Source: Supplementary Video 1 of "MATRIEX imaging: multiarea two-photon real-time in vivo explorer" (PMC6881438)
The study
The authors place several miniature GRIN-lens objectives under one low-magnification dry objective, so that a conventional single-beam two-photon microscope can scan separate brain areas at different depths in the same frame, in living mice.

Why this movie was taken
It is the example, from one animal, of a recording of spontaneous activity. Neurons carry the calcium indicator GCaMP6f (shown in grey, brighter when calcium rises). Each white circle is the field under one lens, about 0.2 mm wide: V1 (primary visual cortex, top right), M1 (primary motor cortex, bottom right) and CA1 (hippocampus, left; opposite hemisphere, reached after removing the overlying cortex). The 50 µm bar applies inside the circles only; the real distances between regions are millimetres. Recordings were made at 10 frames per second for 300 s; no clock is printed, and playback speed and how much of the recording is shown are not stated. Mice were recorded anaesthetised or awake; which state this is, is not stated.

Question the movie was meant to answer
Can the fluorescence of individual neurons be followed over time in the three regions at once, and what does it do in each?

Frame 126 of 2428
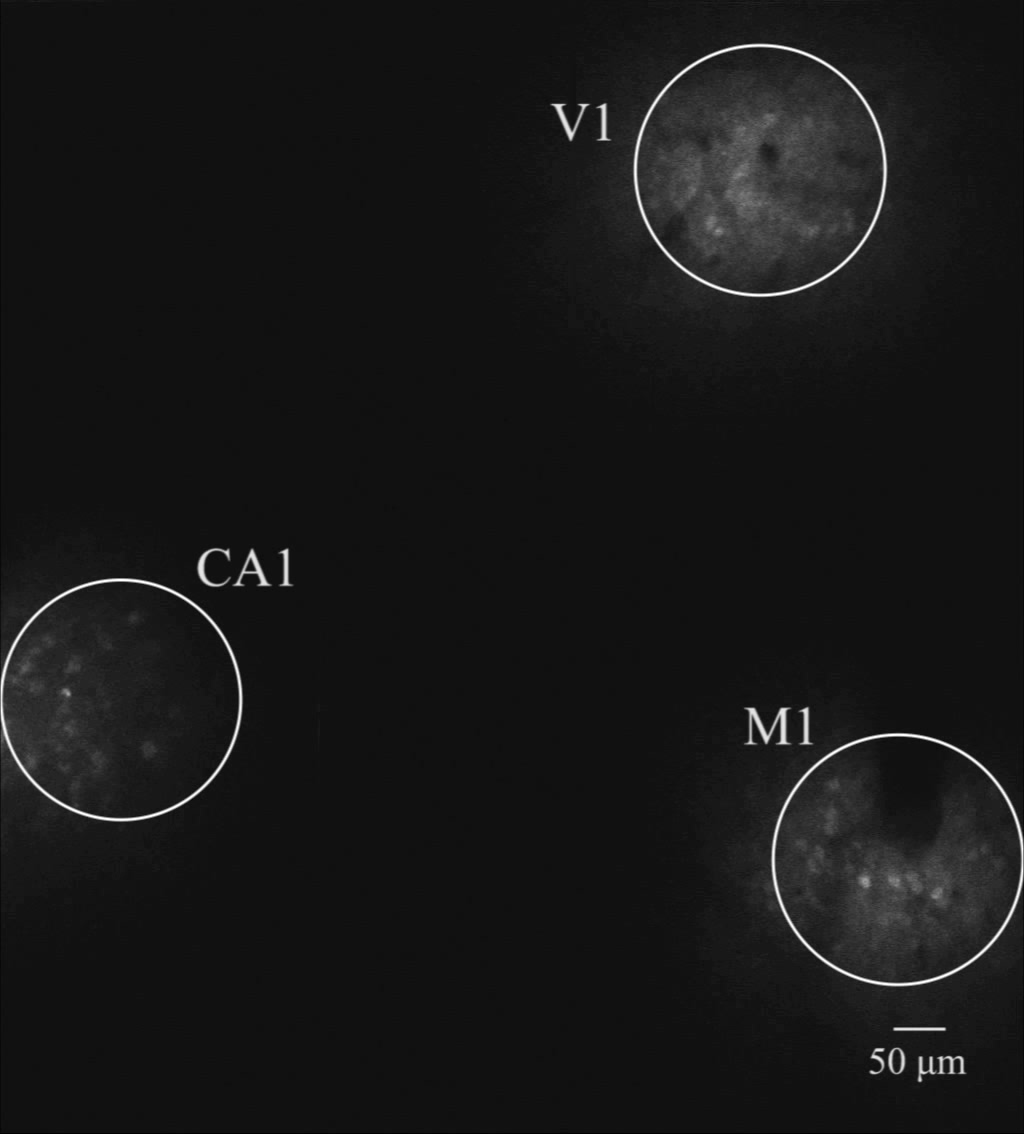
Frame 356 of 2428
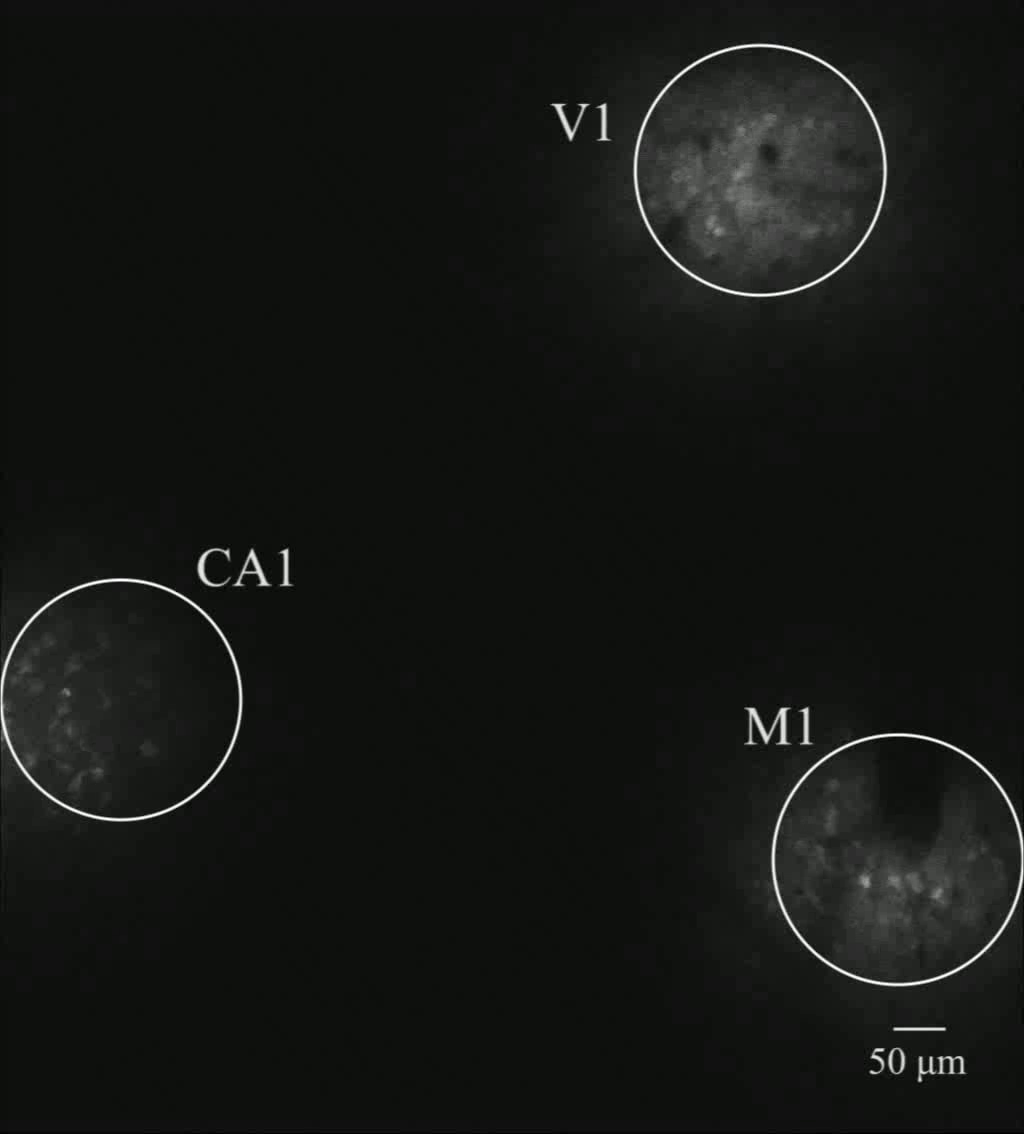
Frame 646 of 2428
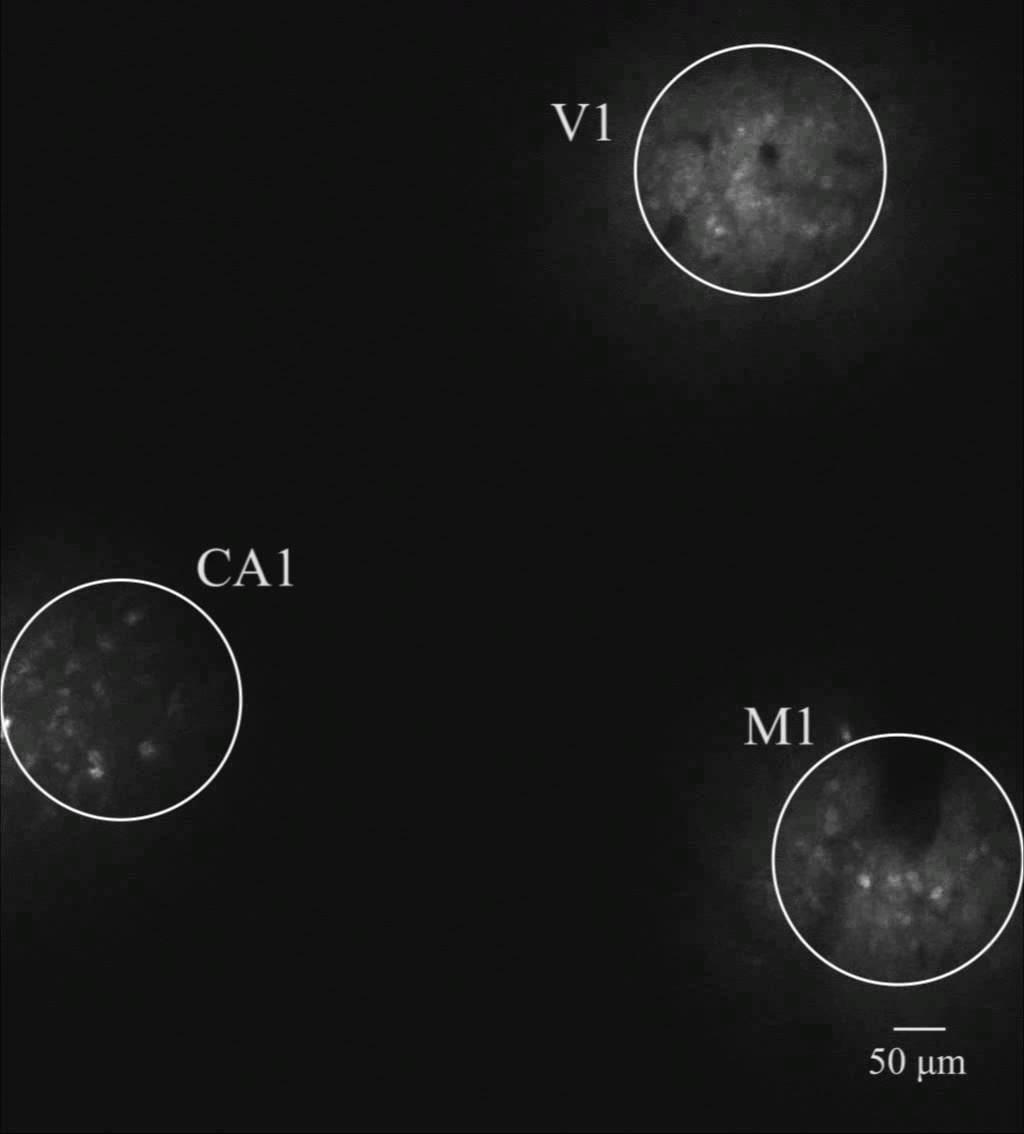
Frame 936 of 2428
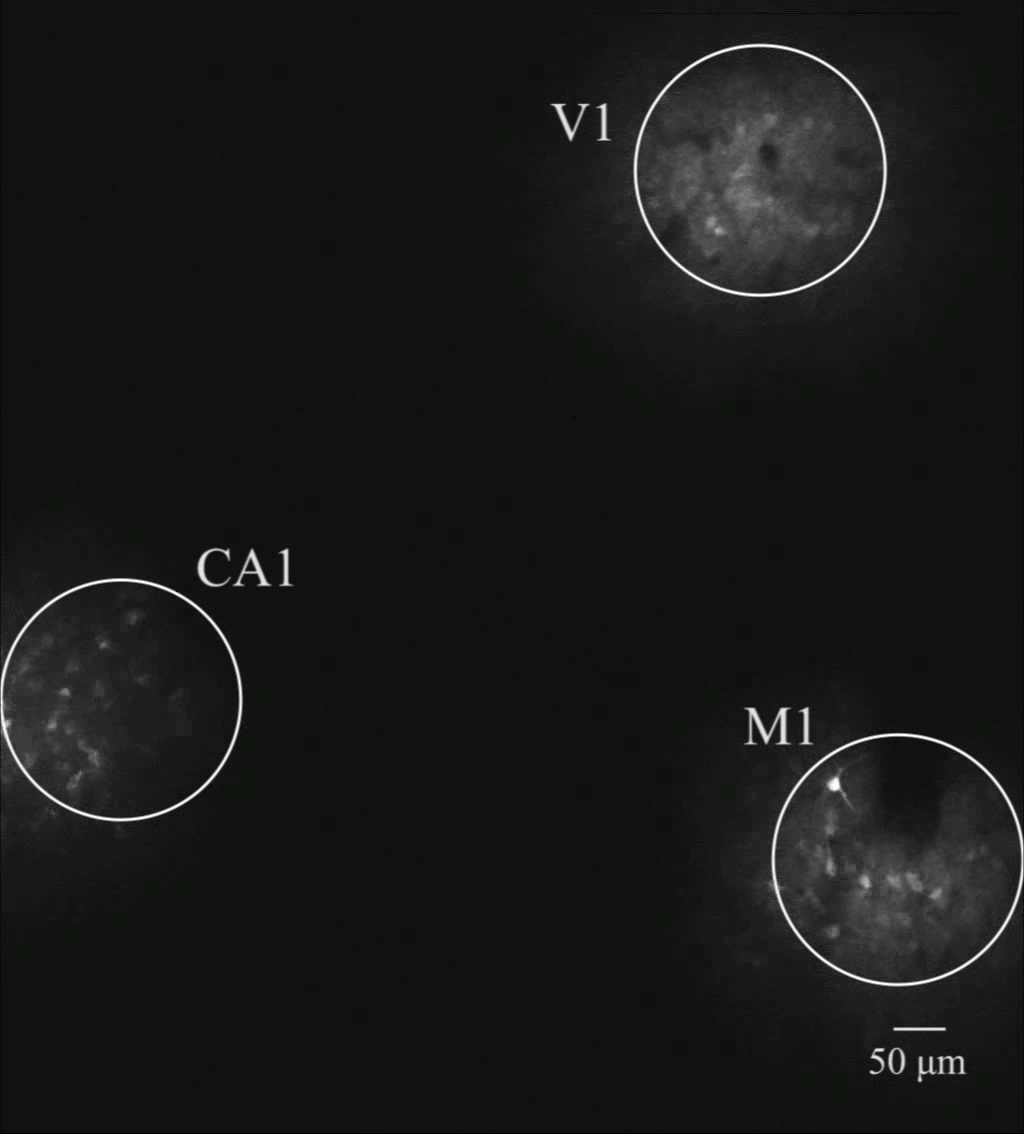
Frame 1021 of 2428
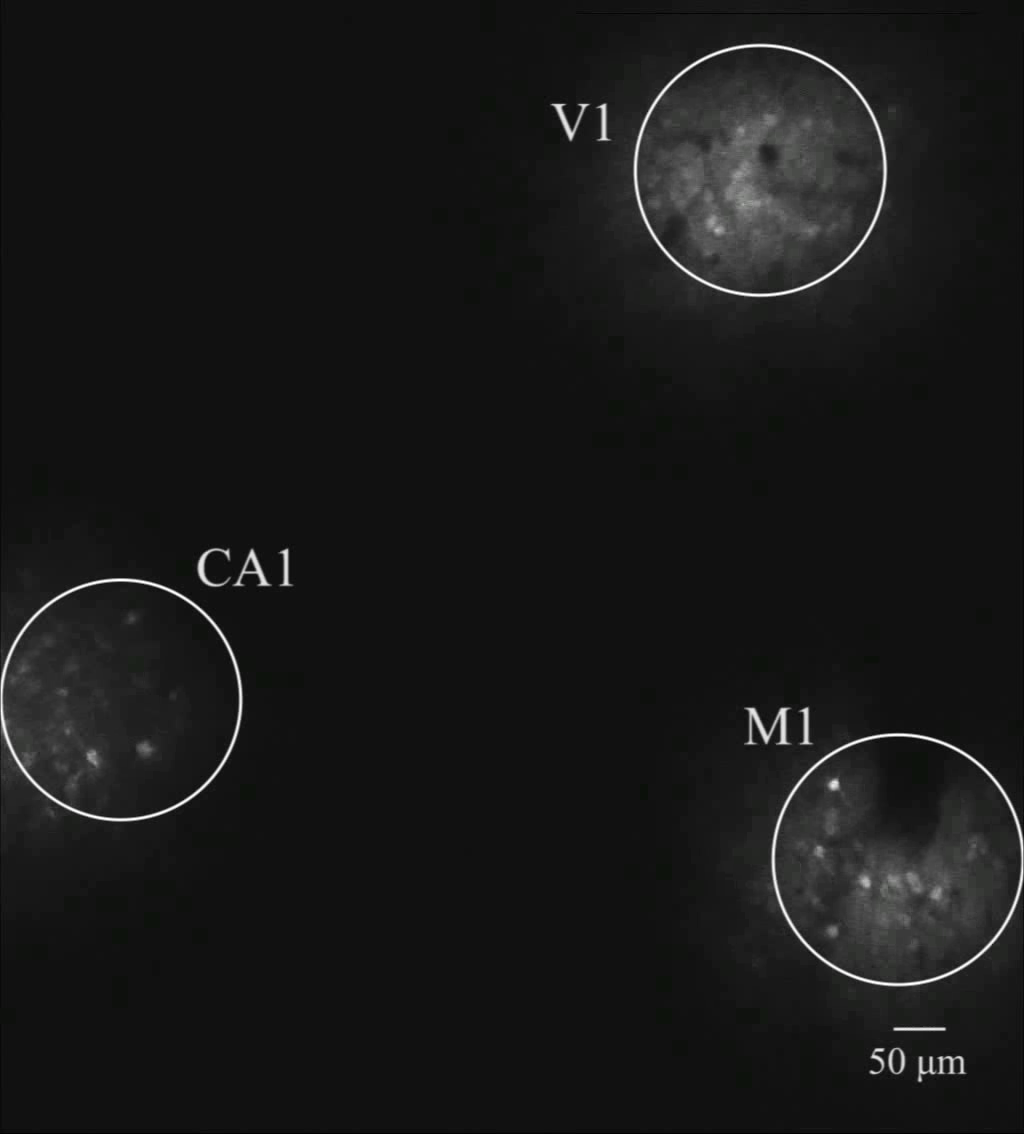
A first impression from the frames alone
V1 and M1 neuropil rise and fall together without visible delay while CA1 hardly follows. Seen in frames: the notes measured repeated joint rises (for example near 136, 266, 476, 866, 1021, 1106), up to about 8% in V1 and 6% in M1 but about 2% or less in CA1. The zero-lag correlation was about 0.7 and fell when one trace was shifted. Established knowledge: neuropil signal comes from many dendrites and axons, and cortical areas share slow-state and neuromodulatory drive. Inference: a global cortical input reaches visual and motor cortex together but bypasses or does not synchronise this CA1 field. The background names only the tracking of individual somata, so this coupling is an additional result. Depth movement common to the cortical lenses, or CA1's much weaker neuropil signal, could also explain it.

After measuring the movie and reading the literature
Background glow links two cortical areas, not hippocampus
In one recording of an anaesthetised mouse, the diffuse calcium glow of visual and motor cortex flickered together by about 5% while the hippocampal field flickered on its own; the paper already reports this contrast between cells, but in this recording the shared glow and slow brightening account for most of that cell-level correlation.

Two limits come first. This is one recording in one animal, and no calcium-independent channel, EEG or motion record exists to test the cause.

The diffuse signals of V1 and M1 do rise and fall together. With cell bodies masked and drift removed they correlate at 0.72, against at most 0.21 when one is shifted in time. Over 12 V1 peaks the mean rise is 5.3% in V1, 4.8% in M1 and 0.8% in CA1, the last within chance; some V1 peaks have no M1 partner. CA1 is not quiet (SD 3.4%) but varies independently, apart from a slow brightening shared by all three fields.

Gain changes should lift CA1 too, yet its pixels follow at only 0.1-0.2 of proportion, against 0.6-0.8 in cortex. Lens crosstalk is negligible in the paper's test. Shared depth motion of one hemisphere remains the chief untested rival.

The halves titled 'Anesthetized state' and 'Awake state' show the same recording: the best match of 223 of 225 CA1 frames lies at an offset of 1180-1185, and cell traces agree at 0.94-0.96. Event times from the anaesthetised side of Fig. 4e fit 4 of 5 CA1 cells clearly and one marginally; awake times fit none of the five. The footage is therefore most likely the anaesthetised recording. The separate compressions allow a codec test: V1 from one half still follows M1 from the other at 0.55-0.61, although compression inflates within-clip values.

The paper already reports the contrast for cells: V1-M1 0.372, cortex-CA1 0.107-0.121. Coherent V1 neuropil under anaesthesia (PMC5519560) and decorrelated CA1 (PMC8016109) are known. A global input bypassing CA1 is not shown: delays are unresolved, CA1 lies in the other hemisphere under removed tissue, and V1-M1 switching under isoflurane is only weakly coupled (PMC9732829).

What may deserve a specialist's look is narrower. The paper calls neuropil 'largely negligible' and mentions no subtraction. Here 831 of 900 V1-M1 spot pairs exceed 0.2, but only 167 after neuropil regression (mean 0.52 to 0.06). Shifted neuropil has almost no effect (0.46-0.52) and artificially added shared transients survive, so regression does not erase correlation in general. Against a complete explanation, 42 of 100 best-contrast pairs stay above 0.2, linear drift alone accounts for half, and real common drive may be removed as well. Whether this holds in the authors' other recordings is untested.

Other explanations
1) Axial motion shared by the two ipsilateral cortical lenses: about 12%. Against: nearly all pixels change in one direction and slope follows brightness in V1 (r 0.86); lateral shift <=0.1 px. For: the file may already be registered, blurred fields hide defocus, same-hemisphere geometry fits. Decisive test (red channel) cannot be run.
2) Laser, detector gain or display scaling: about 3%. Against: one beam and one detector, but CA1 follows at only 0.1-0.2; M1 slope is patchy (5-95%: 0.12-1.21).
3) Video codec: about 3% as main cause. Survives between encodings, but inflates within-clip values.
4) Scattered light, blur or haemodynamics: about 7%. Dark gaps covary with neuropil (r 0.94-0.95), and axial profiles in Fig. 1g are tens of micrometres wide, so 'neuropil' mixes depths. This alters the source volume, not the coupling. Crosstalk between lenses is excluded by Fig. 1f (0.1:100). A blood-volume change common to both cortical sites cannot be excluded.
5) CA1 merely too dim: unlikely. Its neuropil repeats between encodings (r 0.77) yet is unrelated to V1; leakage from active CA1 somata does contribute.

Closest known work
Nearest: PMC6881438 (source, opened), same regions and animal: cell-pair V1-M1 well above cortex-CA1. Left as new: the same ordering in neuropil, and how far neuropil and drift account for the cell values in this recording.
PMC5519560 (opened): mouse V1 neuropil coherent over at least 200 um, stronger than cell-cell correlation and higher under light anaesthesia; one area.
PMC9950142 (opened): two-photon neuropil GCaMP6f tracks LFP under isoflurane; somatosensory cortex only.
PMC7835516 (opened): isoflurane bursts cross rat neocortex typically within 100 ms; widefield.
PMC9732829 (opened): M1 and V1 LFP at 1% isoflurane; 57% of channel pairs significantly synchronous, interactions weak. Speaks against one imposed global drive.
PMC8016109 (opened): anaesthetics decorrelate mouse CA1, opposite to neocortex; CA1 alone.
PMC4830828 (abstract only): isoflurane synchrony in barrel cortex.

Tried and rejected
'Awake' half as replicate or state contrast: same footage. Gain, background, lateral motion, saturation: not supported. Codec as sole cause: rejected across encodings, though it inflates values. Delay: not measurable at about 1.3 s. Neuropil as the complete explanation of cell correlations: rejected, a residue of 167 of 900 pairs, and 42 of 100 among the best-contrast spots, stays above 0.2. 'CA1 is quiet': wrong, SD 3.4%. Suppl. Fig. 1 could not be opened.

